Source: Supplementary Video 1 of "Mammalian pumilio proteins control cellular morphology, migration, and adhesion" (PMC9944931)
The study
The authors work with T-REx-293 cells, a human HEK293-derived line, and compare wild-type cells with cells lacking two RNA-binding proteins, PUM1 and PUM2, and with knockout cells given back PUM1, PUM2 or a GFP control. They test what these proteins do in cell growth, shape, migration and adhesion.

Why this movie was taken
It is the wild-type, untreated member of a set of five time-lapse movies, one per cell line. Single panel, phase contrast (Biostation CT), no fluorescent marker. Cells were plated in a 6-well plate (325,000 cells seeded) 24 h before imaging; no added matrix coating is mentioned for this set. The movie covers 72 h. The supplement says frames are 15 min apart, but the methods say every 10–15 min, and 432 frames over 72 h would fit about 10 min, so the exact interval is unsure. No clock or scale bar is visible in the frames supplied; scale unknown.

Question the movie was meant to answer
How do wild-type cells move, behave when they meet other cells, and occupy the plate surface as the culture grows?

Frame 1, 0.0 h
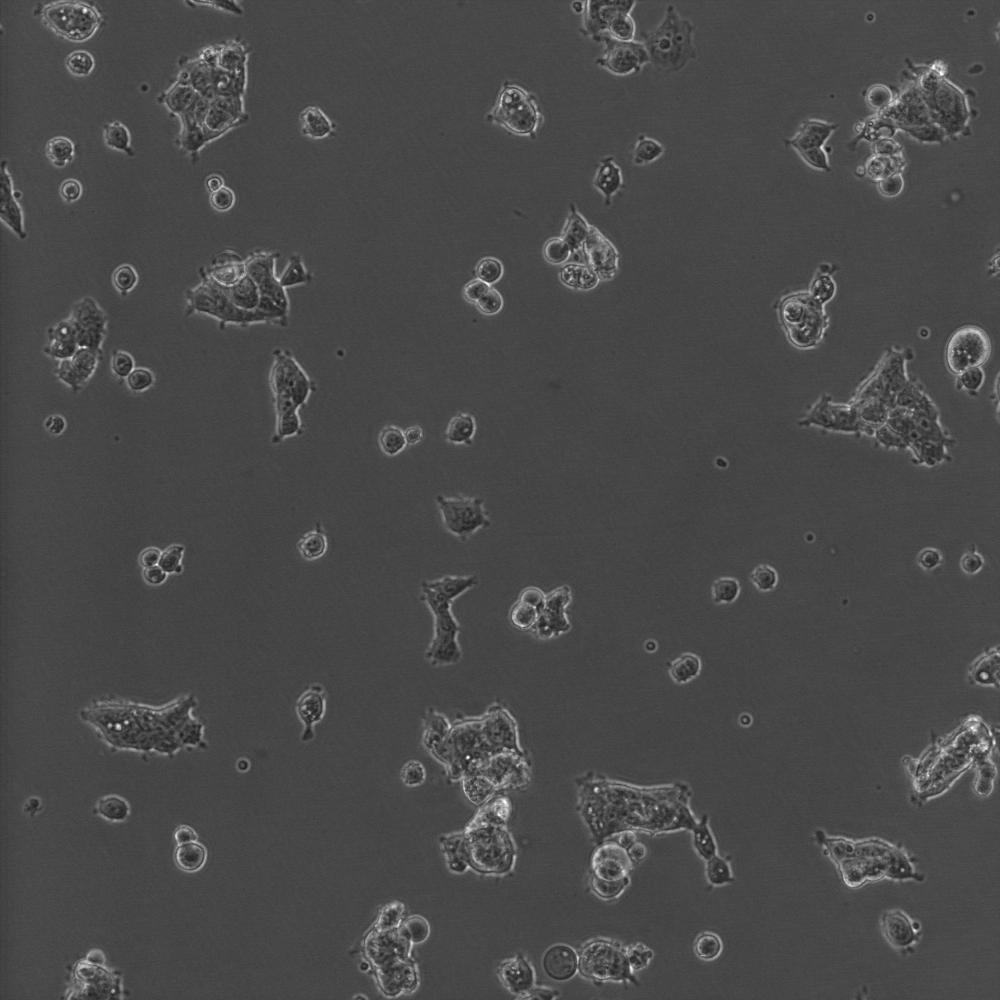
T-REx-293 cells are human embryonic-kidney-derived cells that grow attached but hold plastic rather weakly. To spread, such cells push out actin-driven protrusions and anchor them through integrins, while cadherin junctions bind neighbours into islands. Movement, division and junction strength together decide how the culture fills a plate. PUM1 and PUM2 normally bind recognition motifs in mRNA 3′ ends and lower the output of those transcripts, largely by promoting deadenylation and decay. Here both proteins are intact, so this movie sets the baseline for judging the knockout and rescue lines.

About a day after plating, the population is attached unevenly and most of the plate is still free. Some cells lie flat and phase-dark with short spiky protrusions, alone or in compact islands whose members share close borders, so cohesion is already established. These islands could be clonal, or clumps that were seeded together. Many other cells remain rounded and bright-rimmed, singly, in pairs or perched on islands; they are probably loosely attached, though some could be dividing or dying, which one frame cannot separate. A few very large round bodies may be swollen cells or clusters. Protrusions point in several directions, so no shared direction of migration is evident yet.

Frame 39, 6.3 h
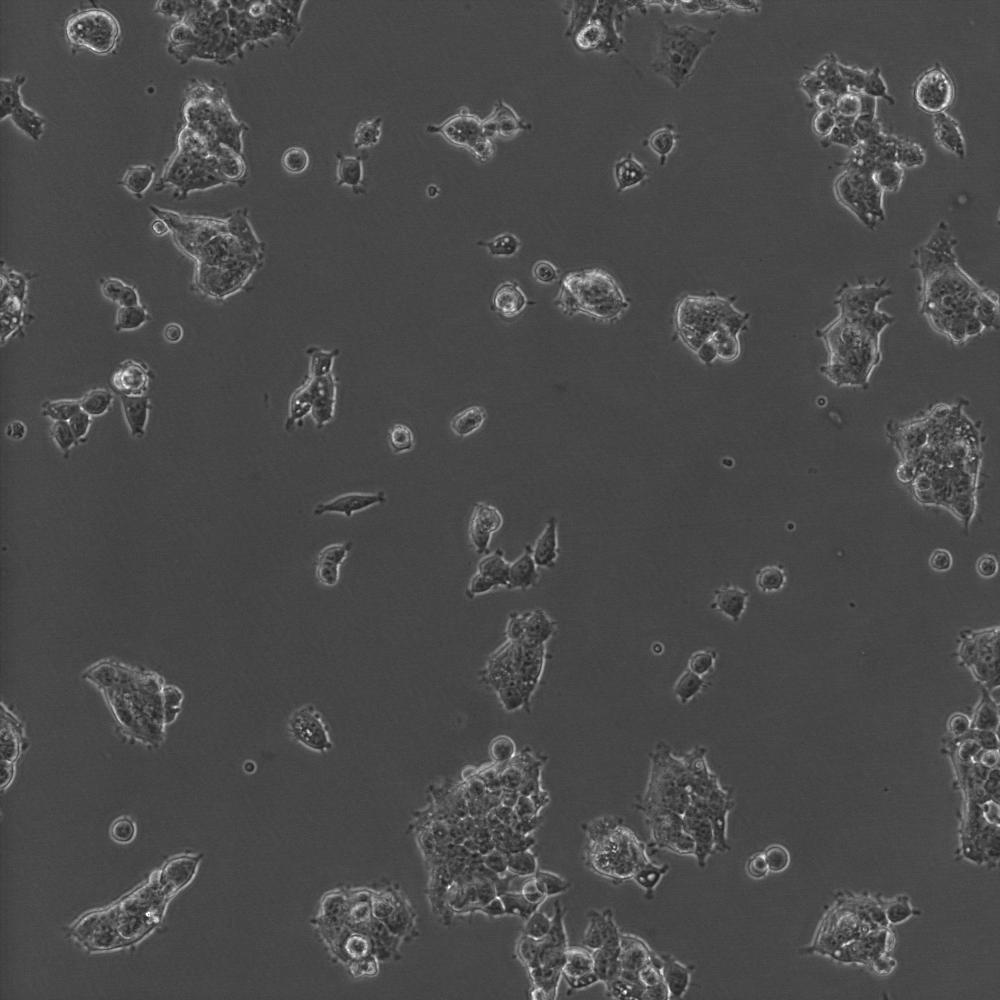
The wild-type cells are reorganising by moving, mostly as cohesive groups, and their contacts prove reversible. Early on, two neighbouring islands in the lower part of the field join and then stay together as one compact sheet. So islands can grow by merging, a route my first note left out alongside clonal growth and clumped seeding. On the right, an angular island meets an incoming one, stays in contact for an hour or two, then part of it pulls away and spreads separately. Another cell leaves its island on a drawn-out tether that breaks. Junctional adhesion and actomyosin traction probably compete here, with weak or young contacts yielding first.

A rounded cluster near the field's centre flattens into a spread island, so some round cells were still attaching. Others stay round, and a few pairs may be recent divisions. Islands shift in different directions, and much of the plate remains open.

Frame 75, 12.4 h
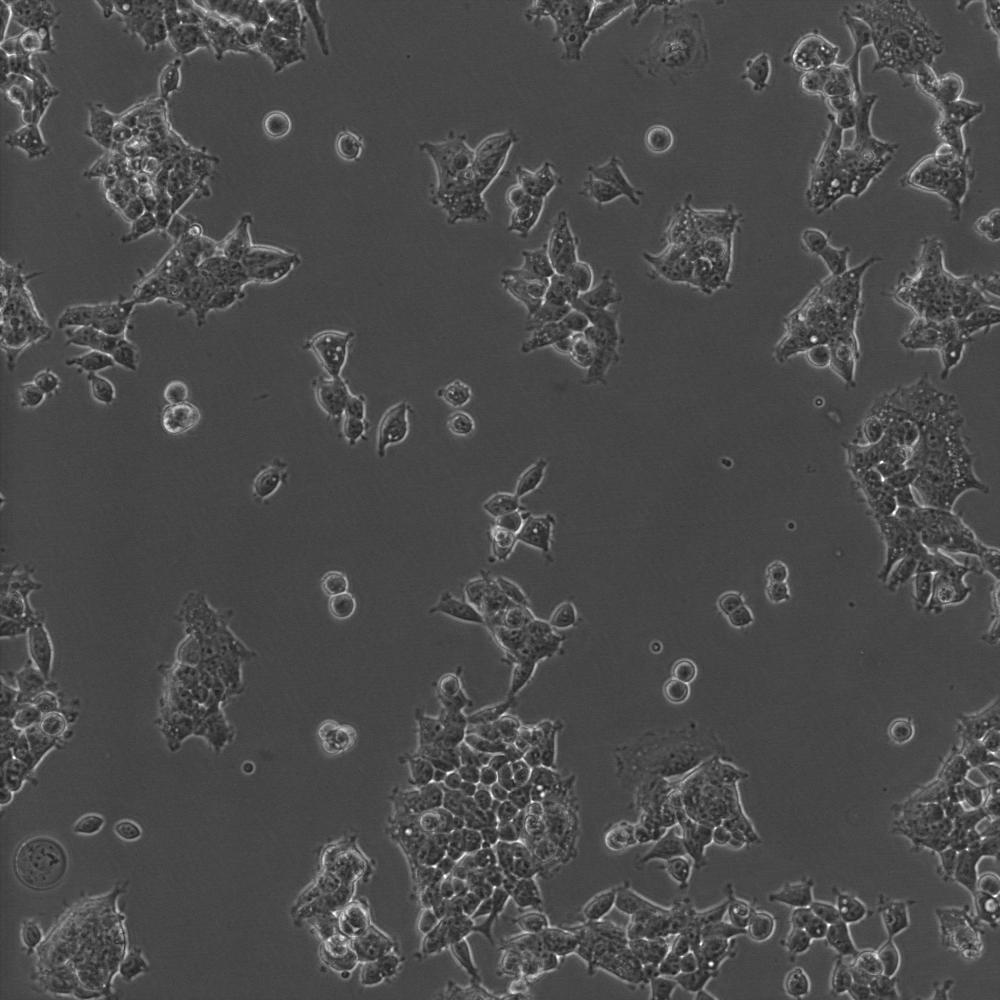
The wild-type cells are shifting from separate compact islands toward a linked network, and division now probably adds to the crowding. At the bottom, a small compact island meets the large sheet at about 8 h and is absorbed, yet a recognisable patch remains there at 12.4 h, so merging does not mean rapid mixing. Another island touches the opposite side of the sheet and then separates, which again shows that contacts can fail. In the upper left, two islands join at about 8.5–9 h, part again near 11.0 h, and are rejoined through a narrow neck by 11.4 h, while the lower one stretches sideways to reach a third group. The same pair making, losing and remaking contact within three hours suggests that actin-driven edges pull outward while young cadherin contacts resist.

Several mounded islands flatten and loosen, making individual cells distinguishable, presumably as substrate adhesion gains on cell–cell compaction. Right of centre, two isolated round cells each become two between about 9 and 10 h, and the pairs stay adjacent, most likely daughters of divisions. Much of the plate is still open; cells cover roughly two-fifths of it.

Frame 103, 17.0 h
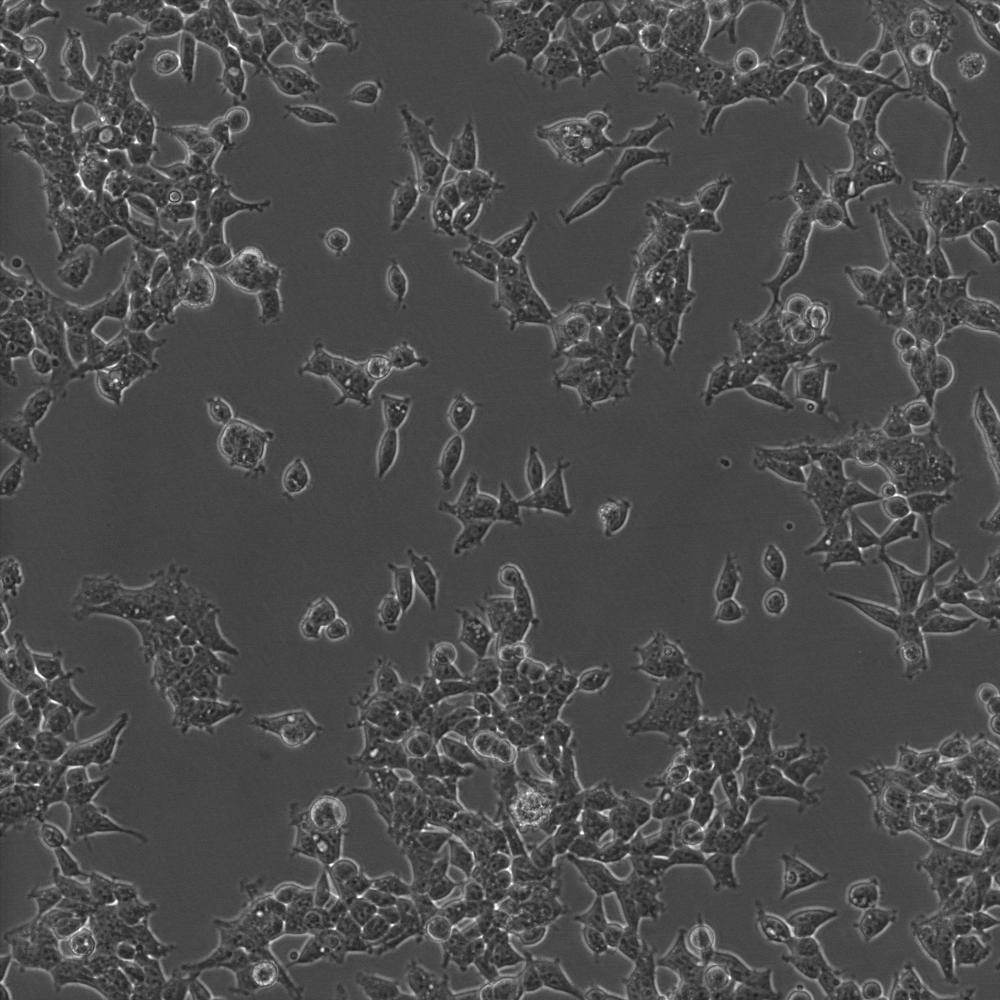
The wild-type sheet is giving up tight packing for spreading, becoming a looser network that covers more plate. The large lower sheet is cobblestone-like at 12.4 h. On its right flank a broad vesicle-bearing patch, probably the island absorbed earlier, draws in its outer margin from about 13.2 h, leaving thin retraction strands. A cell-free gap opens beside it by 13.7–13.9 h, and the patch has become a compact, bright granular body by 14.2 h. The contraction comes first, so it may have torn the neighbouring junctions, although general outward traction by edge cells could add to the load. The body persists; it could be a contracted giant cell, a cluster or dying material.

Cells around the gap elongate and bridge it, leaving several smaller spaces, so the compact sheet I described at 6.3 h was only a temporary state. Meanwhile the sheet joins the island on its left by about 14 h and the one on its right by about 15.5 h. Several rounded pairs become spindle-shaped and stay touching, consistent with adhesion catching up after attachment or division. Spreading and merging visibly drive coverage; proliferation probably contributes too.

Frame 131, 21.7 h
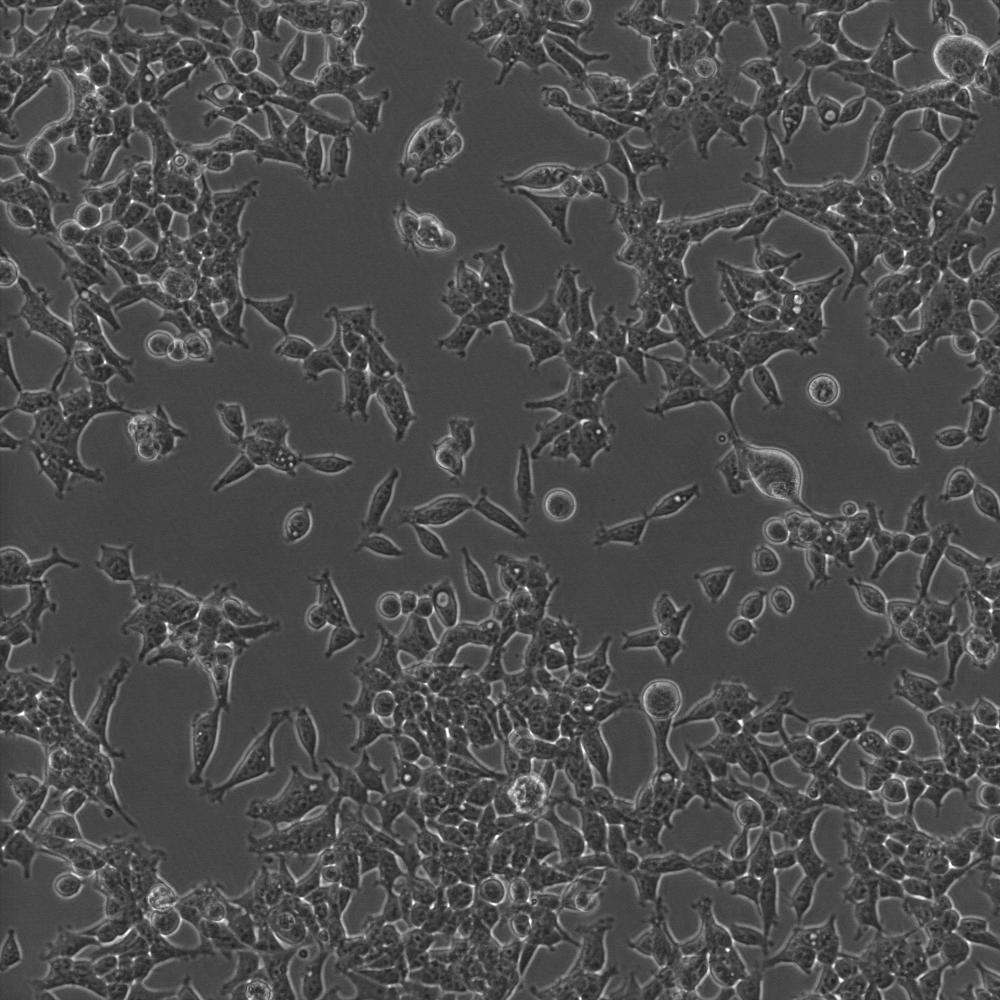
The wild-type cells repair the break in the lower sheet, so its loosening was reversible rather than the lasting loss of packing I implied at 17.0 h. Neighbours close the main gap beside the granular body by about 18.5 h, and the region becomes cobblestone-like again. Crawling into free space and re-forming junctions probably explain such quick closure, with division perhaps adding crowding. The granular body persists among intact neighbours, so it does not prevent resealing.

The sheet also links with islands to its right, while upper islands stretch into chains that join the right-hand network.

Between about 20.9 and 21.7 h, two broad, flat patches without clear internal borders appear to give way to large bulbous bodies, one on a stalk, the other tethered at both ends. These are probably giant, possibly multinucleate, cells contracting while some adhesions hold; mitotic rounding or injury remains possible. Some large round bodies may therefore be single cells, not clusters.

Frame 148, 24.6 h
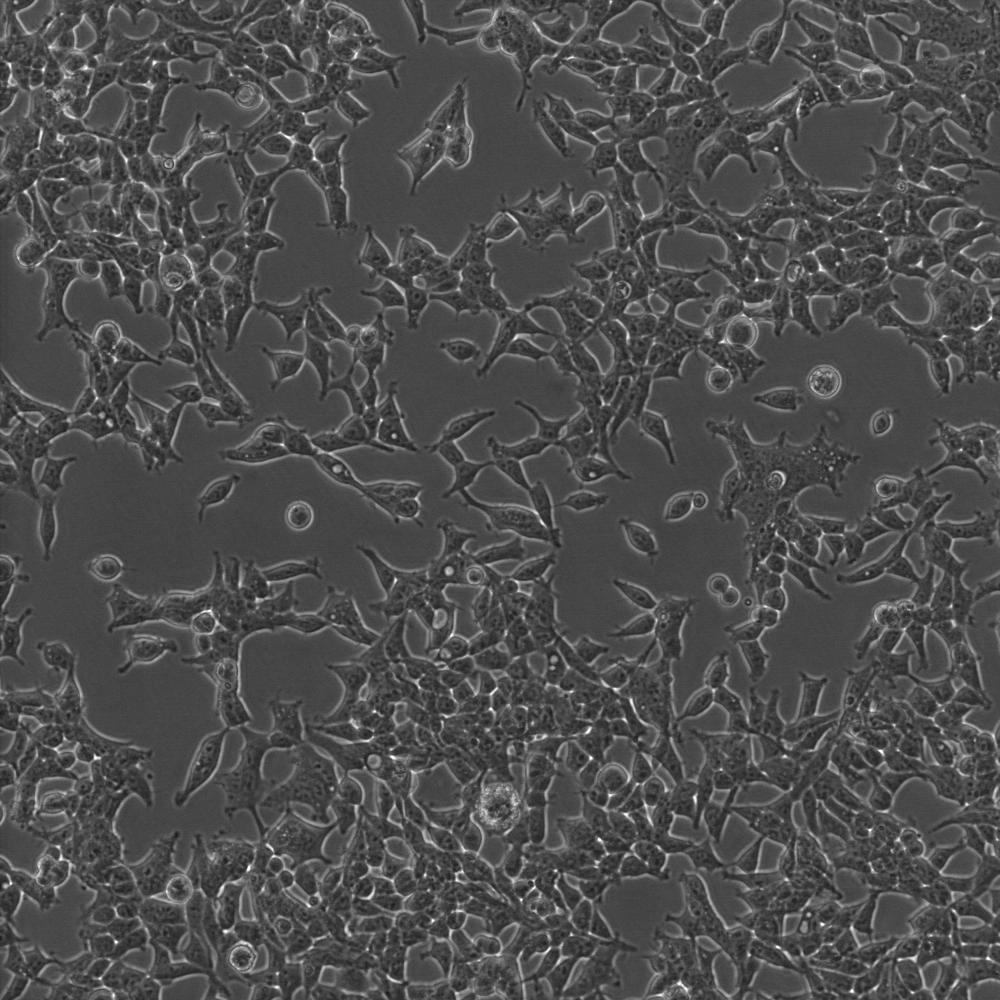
The giant wild-type cells that rounded up at about 21 h were not dying: both recover and spread again. The stalked one breaks into several bulges at about 22.7 h, looks more unified at 23.1 h, then flattens into the sheet's edge. The tethered one becomes lobed at about 23.1 h, starts flattening by 23.6 h and ends as a broad patch without clear internal borders. Rounding, brief lobing and respreading suggest attempted division of a polyploid or multinucleate cell, with furrows that regress. I therefore now favour mitotic rounding over the simple contraction I preferred at 21.7 h, although blebbing during a reversible contraction would look similar and no chromosomes are visible.

Meanwhile, smaller cells bridge the remaining open plate. Central islands lengthen into chains that reach the lower sheet by 24.6 h, and the left-hand island also connects to it. The network is becoming continuous, probably through protrusive crawling and new junctions, while division may help fill it.

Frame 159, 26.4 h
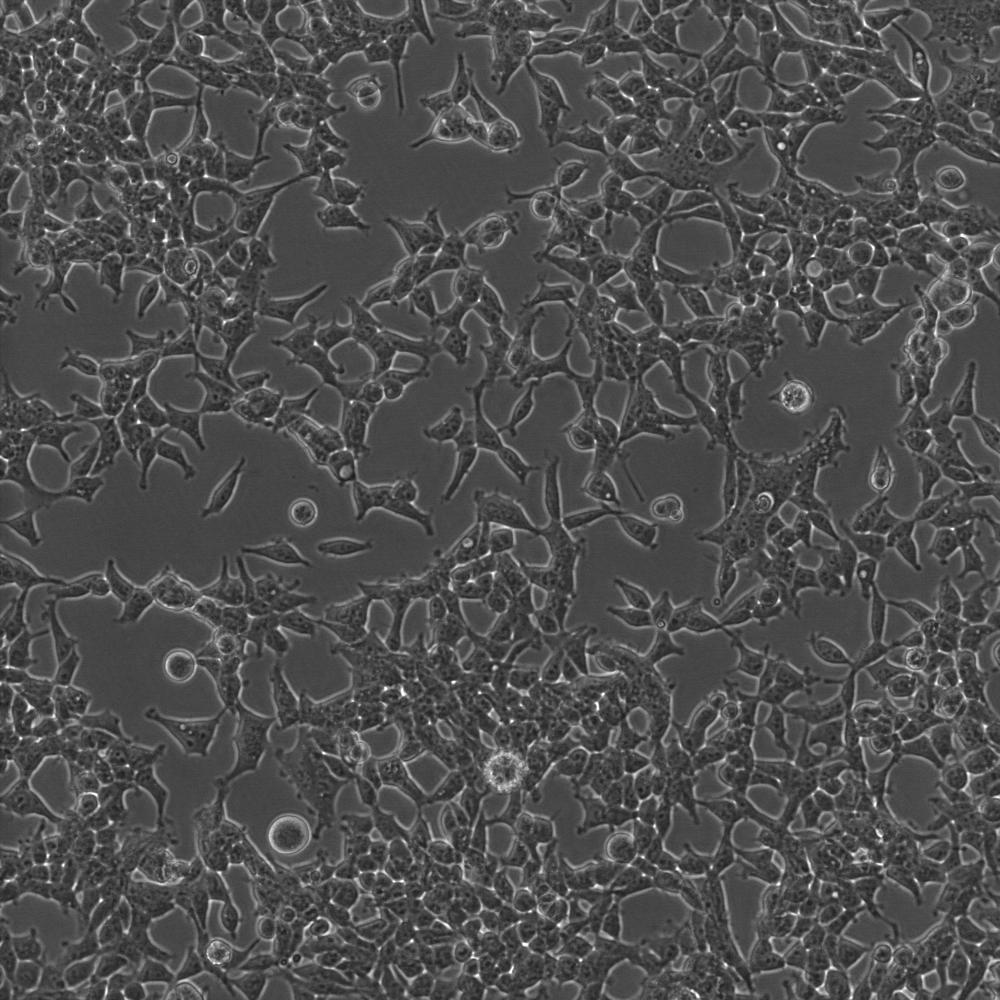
More giant wild-type cells round up, repeating the earlier cycle at separate sites. One broad, flat cell at the left of the lower sheet starts drawing in by 25.4 h, and by 25.7 h it has become a smooth sphere, which it remains at 26.4 h. This sustained, smooth rounding fits mitotic entry, with cortical actomyosin tension and loosening focal adhesions, better than blebbing or injury, though chromosomes and fate are unseen. At the right margin, another broad, borderless patch pulls up by about 25.7 h and becomes several bulges by 26.1–26.4 h. It resembles the earlier lobed cells, so attempted cleavage of a polyploid cell is plausible, but contraction remains possible.

The lower sheet keeps remodelling: small spaces already lie beside the granular body at 24.6 h, and the one on its right widens about threefold by 26 h, so the resealing at 21.7 h was not lasting. Elsewhere, the left-hand island extends a chain toward the edge of the field, and the large spread cell on the right meets the central network, dividing the open plate into smaller pockets.

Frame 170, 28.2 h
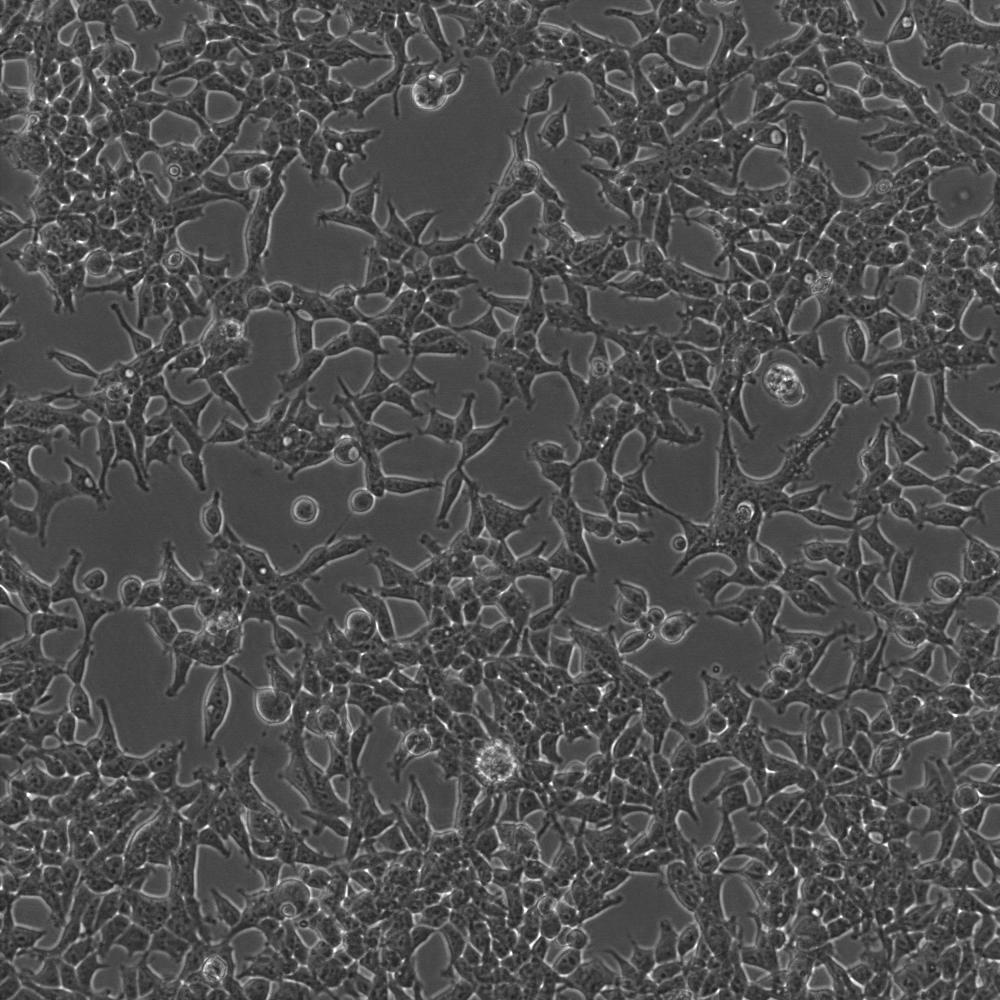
The giant cell that rounded up beside the lower sheet follows the cycle seen at 21–24 h, strengthening the mitotic reading. Its smooth sphere becomes lobed by 26.7 h, is more unified though still rounded at 27.4–27.6 h, then flattens by about 28 h without clearly separated daughters. Cleavage furrows that start and then regress would explain this, though nuclei remain unseen. The smaller sphere by the left-hand chain becomes adjoining lobes or cells by 26.7 h and later respreads against its neighbours, so it may have divided. Another large cell rounds at the sheet's left edge by 28.2 h.

Wild-type contacts stay dynamic. Slender cells link the left-hand group to the central islands from about 26.7 h, but by 28.2 h that bridge has failed, leaving a thin strand near a rounded cell, probably a stretched tether. Spaces left of the granular body merge into a longer cleft. The sheet evidently still trades cohesion for spreading, with open plate redistributed as well as filled.

